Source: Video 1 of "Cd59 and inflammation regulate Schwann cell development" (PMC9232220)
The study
The authors use zebrafish embryos and larvae to ask what the gene cd59, which encodes a small GPI-anchored protein, does in developing Schwann cells, comparing wildtype fish with cd59 mutants.

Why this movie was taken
It is the wildtype recording of a wildtype/mutant pair. A living, anaesthetised sox10:tagrfp embryo was mounted in agarose and imaged by spinning disc confocal (40x water objective, z stacks) from 48 to 55 hours post fertilization, one time point every 10 min, played at 3 frames per second. Single panel, shown in inverted grey, so darker means more TagRFP; the reporter fills the cytoplasm of sox10-expressing cells. The field covers somites 11-13 (about 320 µm) and follows Schwann cells along the posterior lateral line nerve. In other images the paper notes sox10-positive pigment cells outside the nerve; cells are not labelled by type here. Magenta arrows, where they appear, were added by the authors. No clock is visible in the frames seen. Scale bar 25 µm.

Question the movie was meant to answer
How do the labelled cells along the nerve behave over these seven hours in a wildtype embryo?

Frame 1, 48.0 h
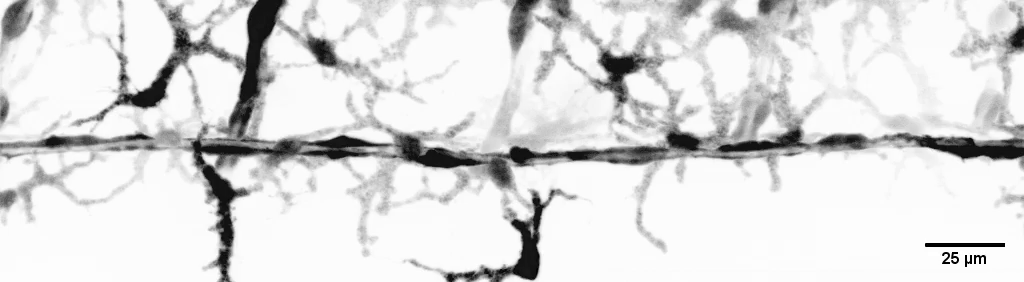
The posterior lateral line nerve carries sensory axons from the lateral line ganglion behind the ear along the flank, and Schwann cells derived from neural crest accompany it. In other zebrafish work, these cells migrate with the growing axons, divide along the nerve, sort axons and then begin to wrap them in myelin. At 48 h they are expected to be immature, before most myelin forms. Cd59 is known as a membrane-bound inhibitor of complement; this wildtype embryo gives the baseline for Schwann cell behaviour when it is present.

The Schwann cells already form a nearly continuous chain. Their TagRFP-filled bodies are mostly spindles stretched along the nerve, joined by thin processes. In the close-up, one spindle and a fine process flank a paler core, probably where unlabelled axons run. A few bodies are more compact, but one frame cannot show whether they are preparing to divide, moving, or seen end-on.

The branched cells above and below are probably neural-crest pigment cells, some crossing the nerve. The thick columns descending toward it, spaced about one somite apart, may be crest-derived cells on segmental paths such as spinal nerves. Migration, division and process extension now have to be judged over time.

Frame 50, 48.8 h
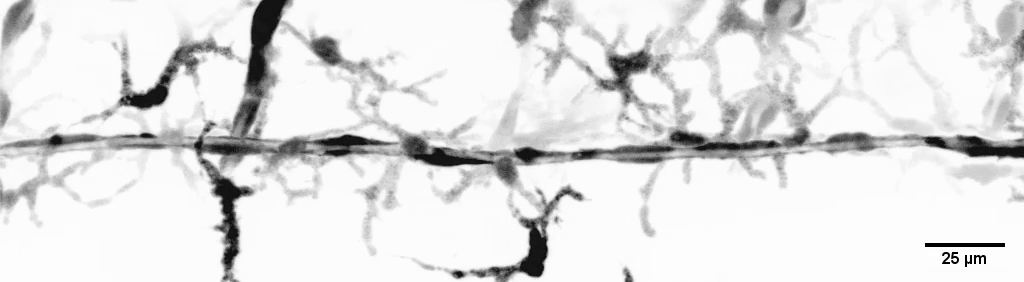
The Schwann cells are mostly holding their places along the nerve: nearly every body keeps its neighbours over these 50 minutes, with small changes of outline and at most a few micrometres of drift. That fits a chain that has already colonised this stretch, since in other zebrafish work Schwann cells advance with the lateral line growth cones, which should have passed these somites before 48 h. No body completes a division. The spindle near the anterior end looks more compact, but shape alone cannot show that it is entering mitosis.

The probable pigment cells are much more active. One above the nerve thins and withdraws the process it had sent down to the nerve, then loses its upward arm from view, while the cell below reshapes its branches. This is probably actin- and microtubule-based exploration. Pale boundaries now cross the thick column, suggesting several cells end to end, though a division there is not excluded.

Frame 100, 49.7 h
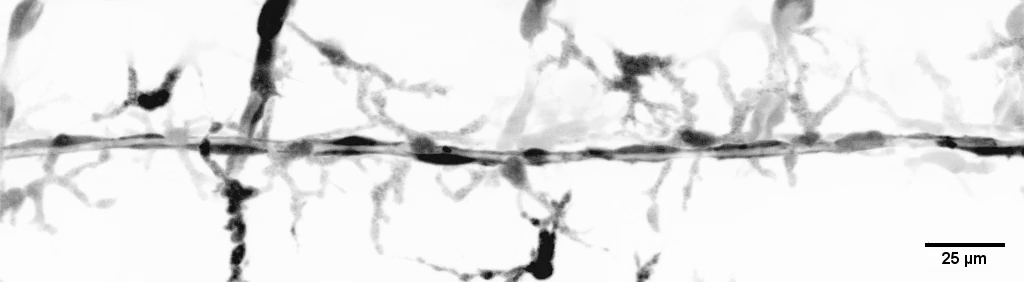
The Schwann cells still mostly hold station, but some contacts between them change. Below the thick column, one spindle tapers to a sharp tip as the strongly labelled bridge to the next body gives way to a pale gap. Near the posterior end, a continuous chain narrows into a small compact body beside a longer spindle. Process remodelling could explain both, and without a seen cleavage I would not call either a division.

The pigment-like cells mainly withdraw: the one above the nerve loses its remaining arm early and rounds up, and one below later pulls in its forked branch. The column's boundary persists without daughters separating, weakening the division idea; the granular cell just above it extends short side protrusions.

A faint elongated patch below the nerve appears tens of micrometres away at successive times, one way and then back. If it is a single cell, it moves far faster than the Schwann cells, perhaps a patrolling leukocyte, though that identity is a guess.

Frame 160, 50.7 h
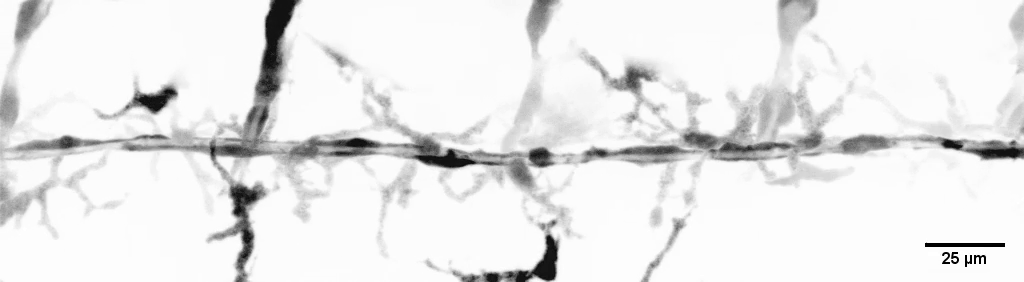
The Schwann cells remain a settled chain: their bodies keep their order along the nerve, and no cleavage appears. One small cell midway along the chain becomes rounder and stays so from about 50.0 h. That could be early mitotic rounding or simple shortening, so it is a candidate to follow. The spindle below the thick column loses some of its sharp taper, suggesting reversible process remodelling.

The column's lower cells form two strongly labelled strips around a paler core, as expected if they ensheathe an unlabelled spinal nerve. A faint continuation below the lateral line nerve suggests it crosses at another depth rather than joining. Its upper cell pushes out a small knob, then withdraws it within about half an hour.

The pigment-like cells remain the most mobile. One thins the process crossing the nerve and grows a side branch, while another advances an arm roughly 15 µm toward the nerve. The faint patch reappears about 40 µm anteriorly after an absence, compatible with a roaming cell, though continuity is unproven.

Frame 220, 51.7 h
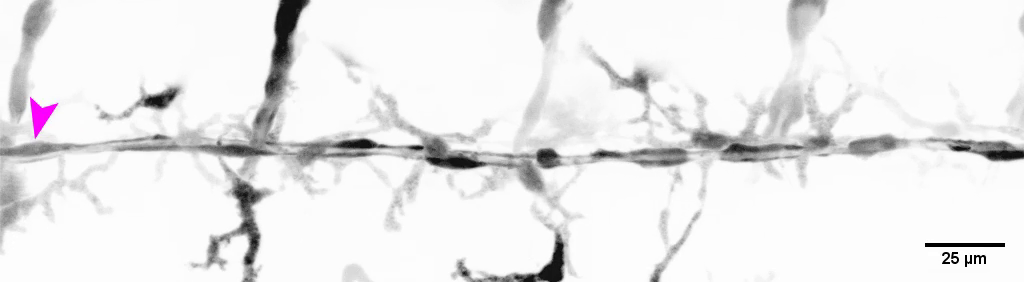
The Schwann cells keep their order along the nerve, but the most anterior one changes shape. Its compact, strongly labelled body persists until about 51.4 h, then a paler, longer spindle lies slightly further anterior. Because the authors' arrow appears with this change, it is the cell to follow. It could be shifting its soma, redistributing cytoplasm or preparing to divide, but no rounding or cleavage shows yet. The small round cell midway has stayed compact for over 1.5 h without cleaving, so simple shortening now seems likelier than mitosis.

The pigment-like cells keep exploring: one forms a hooked, forked branch while its process across the nerve pales and thins, and another pulls in part of its lateral arm. At the anterior edge, a diffuse body thickens, perhaps a cell entering the field.

The faint patch jumps roughly 40-60 µm between some successive time points. If it is one cell, about 4-6 µm/min suits a patrolling leukocyte, though its identity remains a guess.

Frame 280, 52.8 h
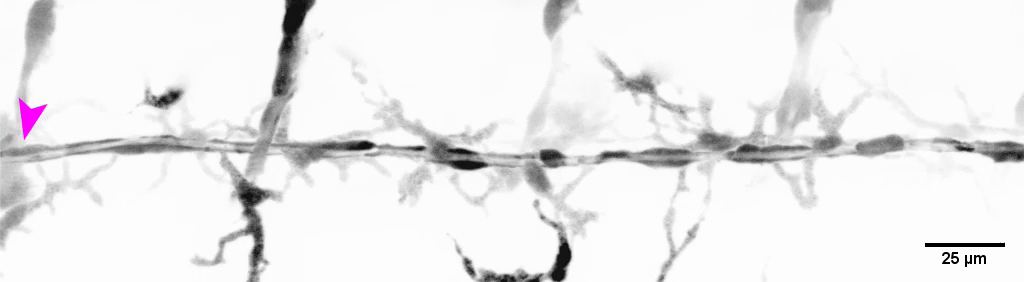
The most anterior Schwann cell very probably divides. Its arrowed soma shifts toward the field edge, is a ball about 9 by 6 µm at 52.4 h, and is long and flat again one time point later. A pale bar crosses the ball at right angles to the nerve, between two strongly labelled halves, as expected where condensed chromosomes exclude cytoplasmic TagRFP. From 52.6 h two low swellings lie end to end beneath the arrow, probably the daughters respreading. In the authors' paired mutant recording such arrows mark mitotic events, and an arrowed cell there shows the same bar and rapid flattening. Cytokinesis itself fell between time points.

The spindle beneath the thick column is moving. From about 52.1 h its thick part slides anteriorly, and its rear edge retreats roughly 20 µm in 40 min to leave thin strands, so "settled chain" needs qualifying: some somata still travel along the nerve. It may be taking up space as its neighbour shifts, though that is a guess. The midway compact cell remains uncleaved.

The column's lower cell loses its paired strips and extends more visibly across the nerve, supporting a crossing path. One pigment-like cell withdraws its lateral arm by 52.3 h.

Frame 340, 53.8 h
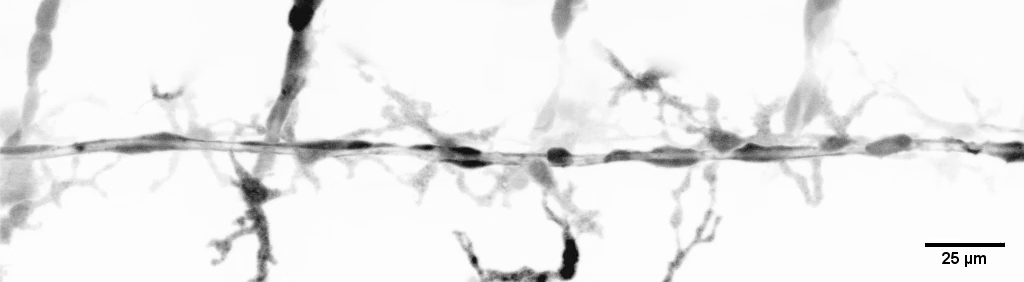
The arrowed Schwann cell does not round up again: its two end-to-end swellings flatten against the axons into one smooth anterior stretch, as expected of daughters respreading after mitosis. A pale gap of about 5 µm opens behind them, and beyond it a small knot forms by 53.8 h. The knot belongs to the neighbouring stretch of chain rather than the daughters, since it tips the processes leading back to the soma that slid forward earlier and to a smaller soma beside it, which swells into a shoulder from about 53.3 h. Behind the thick column, another Schwann soma starts to stretch its front anteriorly while its rear stays put. The midway compact cell stays uncleaved, weakening it as a mitotic candidate.

In the most anterior segmental column, the long cell body is unbroken until 53.6 h, then appears as two swellings joined by a narrow waist at 53.8 h. This could be cytokinesis, though constriction or neighbouring cells separating is possible. The top of the thick column also becomes more compact.

The pigment-like cell above the nerve shrinks to a thin, curved remnant, mostly by 53.1 h. A branch from the cell below the thick column repeatedly probes the nerve. The faint patch appears once, at 53.6 h, again suiting a roaming cell.

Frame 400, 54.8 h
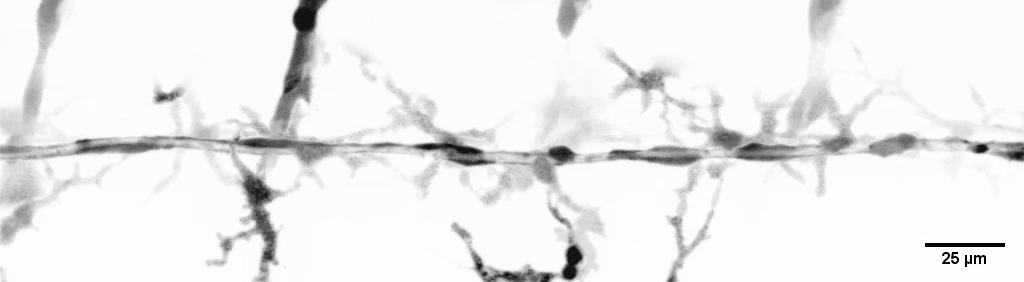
A second Schwann cell translocates: the soma behind the thick column slides about 20 µm anteriorly, past the column's crossing point and into the stretch its neighbour vacated two hours earlier. It moves fastest between about 54.0 and 54.5 h, then slows. The rear empties as the front thickens, as in a cell pulling its soma along a process that already lies on the axons. It does not round up or split. Farther anterior, the earlier traveller shifts forward again toward the knot at its tip while the smaller soma beside it flattens. The midway compact cell stays uncleaved. Near the posterior end a small flat body rounds up at 54.8 h, but at about 4 µm it is far smaller than the cell that rounded to divide.

In the anterior segmental column, a sharp pale boundary separates the two bodies at 54.0 h. They then draw apart on a thinning neck, the lower one ending roughly 15 µm farther down, which supports cytokinesis without excluding a sliding neighbour. The thick column's top cell stays compact for about an hour, long for mitotic rounding. Below the nerve, a strongly labelled body with a shallow waist narrows slightly into two lobes, compatible with beading.

The faint cell lingers beside that body, changing shape every ten minutes, perhaps a leukocyte inspecting it.

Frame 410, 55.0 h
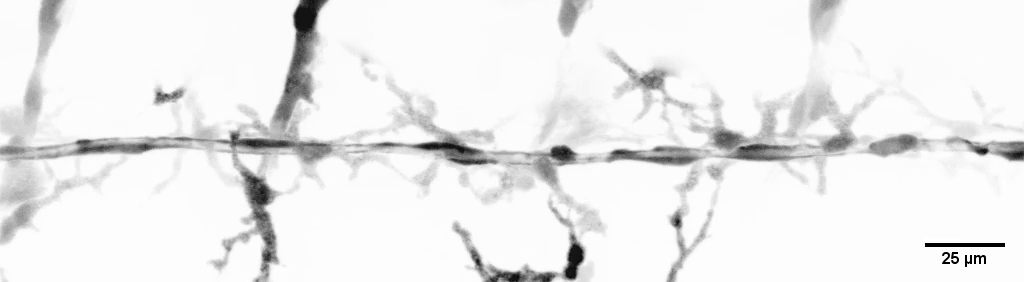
The pigment-like cell below the thick column pushes its probing branch across the lateral line nerve, at the same place where its earlier process crossed until about 51.8 h. What was a speck at the upper edge is now a blunt knob joined by a continuous process, likely cytoplasm flowing into an actin-driven tip. The projection cannot show whether it touches the Schwann cells or passes at another depth.

The Schwann soma that slid past the column has almost stopped, so its translocation was a burst. The small round body near the posterior end is already flattened and tapered; its small size and lack of visible daughters make brief contraction likelier than mitosis.

The two lobes below the nerve stay joined by a waist of unchanged width, so beading now looks likelier than division. The thick column's top cell stays compact but becomes more angular, still uncleaved.

Over seven hours, these wildtype Schwann cells kept their order and remodelled their processes; two moved their somata by more than 20 µm, and one, the arrowed cell, very probably divided.

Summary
Neural crest-derived Schwann cells line the unlabelled sensory axons of the posterior lateral line nerve. In other zebrafish work they migrate and proliferate along these axons, with migration complete by 48 h (PMC3957165), then myelinate; neither axons nor myelin are labelled here. At 48 h the spindle-shaped cells already form a nearly continuous chain, and they largely keep their order to 55 h while contacts thin, taper and re-form. The most anterior cell elongates by 51.7 h, rounds at 52.4 h with a pale bar across its middle, and by 52.6 h has become two low swellings end to end: very probably a division. Two somata slide anteriorly: one from about 52.1 h leaves the stretch below a segmental column, and its posterior neighbour moves into that stretch, fastest at 54.0-54.5 h. Such movement probably uses the cytoskeleton to pull the soma along a process already on the axons. Surrounding pigment-like cells change faster, withdrawing arms between 48.8 and 53.1 h and repeatedly probing the nerve; one branch re-crosses it at 55.0 h. The segmental columns may ensheathe spinal nerves, and a cell in one may divide at 53.8-54.0 h.

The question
The movie answers it well for one stretch of one nerve. Wildtype Schwann cells form a persistent chain that remodels processes, occasionally moves somata (especially 51.9-52.8 and 53.6-54.8 h) and still divides at a low rate: one arrowed event in about 320 µm over seven hours. The evidence for that division is the single round time point, the pale bar where chromosomes would exclude TagRFP, the rapid return to two flattened swellings, and the same sequence in cells the authors arrow as mitotic in the paired mutant recording. Cytokinesis fell between time points and chromosomes are unlabelled. No other cell on the nerve rounds to that size, but ten-minute sampling and the field edges could hide events. One wildtype recording cannot show what Cd59 does; that needs the mutant and counts across fish.

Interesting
1. Two neighbouring Schwann somata move in bursts, the second into the stretch the first left about two hours earlier. They may be adjusting spacing along the axons before myelination. I am confident of the movement, not its purpose. Labelling nuclei and axons would show whether the nucleus travels; inhibiting myosin or microtubules in single cells would test the mechanism.

2. One midway Schwann cell is already compact at 48 h, shortens from about 8 to 6 µm by 50.4 h and stays compact to the end without cleaving. The arrowed cell was round for only one time point, so ordinary mitosis is unlikely here; it could be a delayed cell, a stressed cell or simply a short one. I am confident of the shape, unsure of its state. A histone reporter, a FUCCI cell-cycle reporter and a death marker would separate these.

3. A faint patch below the nerve reappears tens of micrometres away, then lingers near a beaded body around 54.8 h. It could be a patrolling leukocyte, but with low confidence: continuity is unproven. Imaging mpeg1 (macrophage) and mpx (neutrophil) reporters every minute would test identity and contact.

